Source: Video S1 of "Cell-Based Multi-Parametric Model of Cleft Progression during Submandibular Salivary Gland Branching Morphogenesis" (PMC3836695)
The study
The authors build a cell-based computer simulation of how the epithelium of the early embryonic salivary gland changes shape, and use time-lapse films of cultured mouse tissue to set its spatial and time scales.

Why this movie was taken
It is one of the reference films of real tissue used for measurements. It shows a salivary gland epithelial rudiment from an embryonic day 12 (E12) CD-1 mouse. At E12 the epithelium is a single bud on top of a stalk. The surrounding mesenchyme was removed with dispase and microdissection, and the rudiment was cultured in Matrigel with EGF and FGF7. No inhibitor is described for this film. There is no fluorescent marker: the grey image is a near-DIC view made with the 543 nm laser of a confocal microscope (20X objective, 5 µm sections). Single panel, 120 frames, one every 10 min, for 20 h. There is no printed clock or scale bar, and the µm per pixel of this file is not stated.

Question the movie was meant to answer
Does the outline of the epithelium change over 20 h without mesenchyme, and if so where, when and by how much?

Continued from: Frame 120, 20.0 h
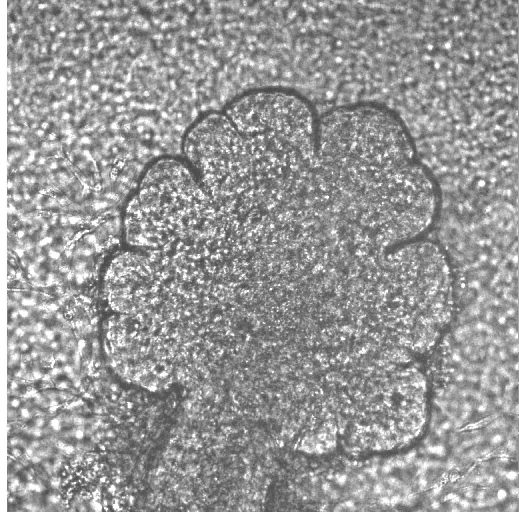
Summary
The epithelium of this rudiment folded itself from one smooth bud (0.0 h) into about nine lobes, plus a small bulge beside the stalk, by 20.0 h. In other salivary studies, ROCK1-driven actomyosin contraction and fibronectin assembly advance clefts (PMC3293912); none of these is labelled here. The bud first widened by about 11% within 3 h, probably mostly through settling and cell rearrangement, then drew in to about 7% above its starting width by 6 h. While it drew in, its border notched at the clump-side shoulder (clear by 5 h) and again beside the tip; the clump-side flank dented from about 7 h, and a shallow bend at the opposite mid-flank, present since 2 h, sharpened from 7.7 h. Until about 9 h these stayed shallow while lobes rounded beside them. Then their floors moved inward at different times, and a further cleft cut in beside the stalk between 10 and 12 h. The clump-side floor stopped at about 12.5 h, after which lobes advanced around it; the tip, shoulder and mid-flank floors kept moving. Some minor notches vanished, and new splits deepened after 18 h. Slow widening from about 11 h brought the total to about 15%, so growth probably contributed to the later part.

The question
Yes, the outline changes without bulk mesenchyme. It does so mainly around the crown, both flanks and the opposite base, while the tip hardly advances and stalk edges are too focus-dependent to measure well. The 0.0 h frame shows no cleft; 3.5 h shows widening and shallow dips; by 10.1 h several notches are about 4-7% of starting width deep; at 15.1 h the main slits are about 8-12%; at 20.0 h the four deepest are about 15%. The movie answers where and when clearly, and how much only in relative terms, because scale is missing and one plane cannot give volume. It answers "without mesenchyme" only partly, because mesenchyme-like cells remain.

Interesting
1. The mid-flank bend opposite the clumps sits at nearly the same place from about 2 h, 1-2% deep until 7 h, until it becomes a deep cleft. The dip beside the tip fades and returns at its own site. Sites may keep a local memory, such as matrix or weak adhesion. Fairly sure for position; cause unknown. Test: image labelled fibronectin and myosin from the start, then ablate early dips.

2. Spindle-shaped, branching cells spread along the clump-side flank, and others appear below the opposite base from about 10 h. Residual mesenchyme could tether or signal to clefts; the clump-side cleft starts where the adherent strip begins. Fairly sure they are motile cells, unsure of identity or effect. Test: stain PDGFRα and E-cadherin; compare cleaner rudiments, or ablate these cells.

3. The border lengthens far more than the bud widens, so a steady width cannot exclude growth at the surface. In other cultures of isolated salivary epithelium, outer-layer division and outward-moving inner cells were proposed to buckle the border into clefts (PMC5954160), whereas early branching has also been described as independent of proliferation (PMC4398443). Sure of the lengthening in this plane; the source is a guess. Test: track photoconverted surface and inner cells in 3D, with and without proliferation blocked.

